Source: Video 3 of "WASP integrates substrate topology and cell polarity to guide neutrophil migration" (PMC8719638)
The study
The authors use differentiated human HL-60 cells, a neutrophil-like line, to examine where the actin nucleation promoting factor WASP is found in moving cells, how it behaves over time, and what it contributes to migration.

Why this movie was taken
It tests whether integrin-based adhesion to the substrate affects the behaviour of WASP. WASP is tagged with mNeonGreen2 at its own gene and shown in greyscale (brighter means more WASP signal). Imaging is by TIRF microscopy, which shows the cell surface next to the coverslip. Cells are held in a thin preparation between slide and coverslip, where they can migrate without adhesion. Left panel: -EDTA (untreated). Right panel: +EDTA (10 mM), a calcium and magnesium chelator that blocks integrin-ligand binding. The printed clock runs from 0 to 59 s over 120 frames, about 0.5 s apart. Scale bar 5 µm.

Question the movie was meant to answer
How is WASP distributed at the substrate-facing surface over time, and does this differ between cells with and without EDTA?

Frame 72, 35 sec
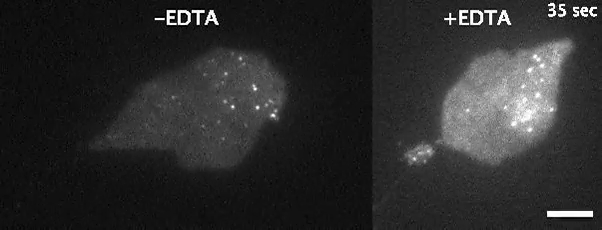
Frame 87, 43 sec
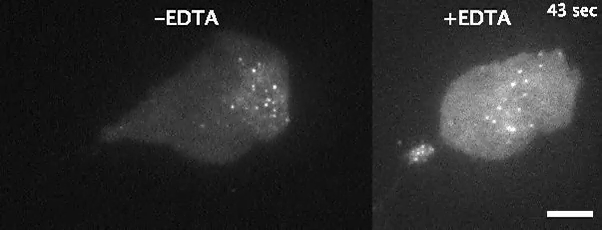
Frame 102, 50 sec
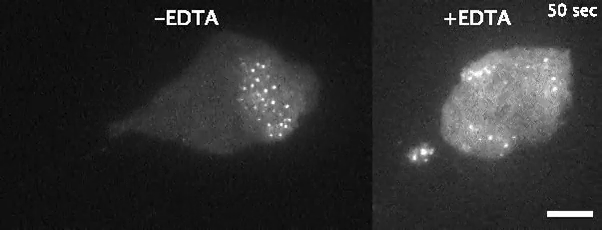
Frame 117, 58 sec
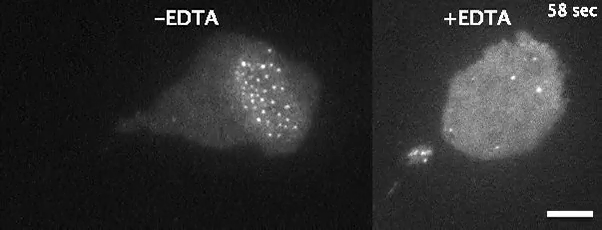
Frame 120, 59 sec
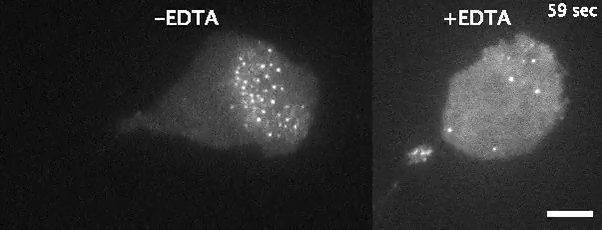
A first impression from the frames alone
One WASP site may ride the flow across most of the cell for about 27 s, dimming and re-brightening without losing its course. Seen in frames: a punctum near the front margin at about 32 s can be linked sheet by sheet along a smooth path, close inside the flank, to the punctum still at the rear margin at 59 s. By eye the path is about 9 µm, or roughly 0.3 µm/s. It is bright at 39-44 s, faint at 49-51 s, bright again at 52 s, then weaker. The notes followed single puncta for about 6 s and treated the rear group as partly new. Inference: the site (membrane invagination, scaffold or actin-bound platform) may outlive individual bouts of WASP recruitment, so fading need not mean disassembly. Identity is least certain at 49-54 s, when neighbours run on parallel paths.

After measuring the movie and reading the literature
A drifting WASP spot dims, then recovers
In one neutrophil-like cell kept from gripping the glass, a single spot of the actin regulator WASP drifted about 9 µm from the front margin towards the rear for 28 seconds, faded to about a fifth of its brightness without disappearing, and brightened again on the same path.

What cannot be said comes first. No membrane, actin or scaffold marker was imaged, so the movie cannot show a site that outlives its WASP. The population test of that idea also failed in the EDTA cell: tracks that vanish for four or more frames reappear on their predicted path in only 2 of 58 cases, against a control of 0.7 and a maximum of 4. Most shorter reappearances (12 of 58) are dim spots crossing a threshold.

What is seen is narrower but solid. One WASP punctum of 91 tracks, in one EDTA-treated cell, travels from the front margin at frame 63 to the rear flank at frame 119, about 28 s and 9.4 µm. A tracker not given the reader's path returns it as the longest track, although a stricter threshold breaks it at frame 98. It moves with its neighbours while the cell hardly shifts, so it is riding a flow.

Between frames 96 and 100 its signal falls from 73 to 14, then reaches 86 by frame 106. Surrounding signal falls only from 86 to 78, and a neighbour is bright at the time. Lift of the whole membrane therefore explains little, though retraction of the tiny site itself remains possible. At positions interpolated across the dip, signal stays well above shifted paths: the spot was faint, not gone.

Partial dimming is common. Eight or nine of 28 long EDTA tracks and 29 or 32 of 85 untreated tracks fall below half and recover; noise alone gives none or nearly none. Local background rises with recovery in 7 of 8 EDTA cases, consistent with regional recruitment but also with shared height changes. Short reappearance repeats in V1, not in V6.

The source paper covers most of the ground. It reports flow and earlier disappearance with EDTA (Fig 1E, F), draws a fixed punctum that fades and returns (Fig 1B), and shows WASP leaving and re-enriching at one bead when front signals return (Fig 4F). My tracks reproduce its average end position. This punctum is the extreme: still lit at 0.45 of cell length when the other front-born tracks had ended by 0.53. The disappearance analysis excludes unfinished tracks, so would omit it.

What remains new is one native, flowing punctum behaving in seconds much as a bead site does over minutes. Flow-carried actin foci are known in B cells. More EDTA cells with a membrane or FBP17 marker would test whether a lasting site is there.

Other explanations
1. Mislinked puncta at frames 99-104 (about 0.07). For: weakest detection at frame 100, new neighbour about 11 px away, 6-sigma track breaks there. Against: peak within 0.4-0.8 px of the fitted path; neighbour has its own track.
2. Membrane lift in TIRF as sole cause (about 0.1). For: spot and local background covary. Against: spot falls about 80%, background about 10%, and a neighbour is bright. Retraction of the sub-resolution site itself cannot be excluded.
3. WASP reassembling on flowing cortex with no lasting site (about 0.05). Against: residual signal throughout. For: no marker was imaged.
4. Threshold flicker. This does explain most population reappearances: 12 of 58 at gaps of 2 or more falls to 2 of 58 at 4 or more. It does not explain this punctum's roughly five-frame photometric dip.
5. Compression or noise. Visible in places, but the noise null yields no such dips in 28 tracks.

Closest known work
PMC8719638 (source, opened), nearest. Same: EDTA retrograde flow, same movie; Fig 4F shows fading and re-enrichment of WASP at one bead. Different: bead is artificial and fixed, minutes not seconds. Left as new: the same behaviour, partial, on 1 flowing native punctum in a non-adherent cell.
PMC10715734 (opened): B-cell actin foci arise at lamellipodia and move centripetally, N-WASP dependent; actin imaged, no re-brightening in passages read.
PMC4355629 (opened): WASP-dependent actin foci at T-cell receptor clusters, which move centripetally; different cell and label.
PMC5461030 (opened): WASP foci in HL-60 cells; no EDTA or flow in passages read.
PMC10202956 (abstract only): periodic podosome oscillations and waves.
PMC12864879 (abstract only): curvature-driven Cdc42-FBP17-N-WASP clusters.

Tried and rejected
General site memory after true absence in EDTA: rejected at 4 sigma (2 of 58 against 0.7, max 4, gaps of at least 4 frames). At 6 sigma, 3 of 42 against 0.4 (max 2), but with residual signal of 25-39 in the gap, so dim rather than absent. Without EDTA longer gaps remain above control on average (10 of 106 against 1.6, max 6). Mislinking and noise were tested and not supported. Membrane lift as sole cause is unlikely. V6 negative (not registered to the cell, so weak). Time-shift control uninformative without EDTA because sites are static. The correlation of 0.73-0.80 for this punctum is smoothed and autocorrelated; the population value is lower, 0.35. Searches cover only the open subset.

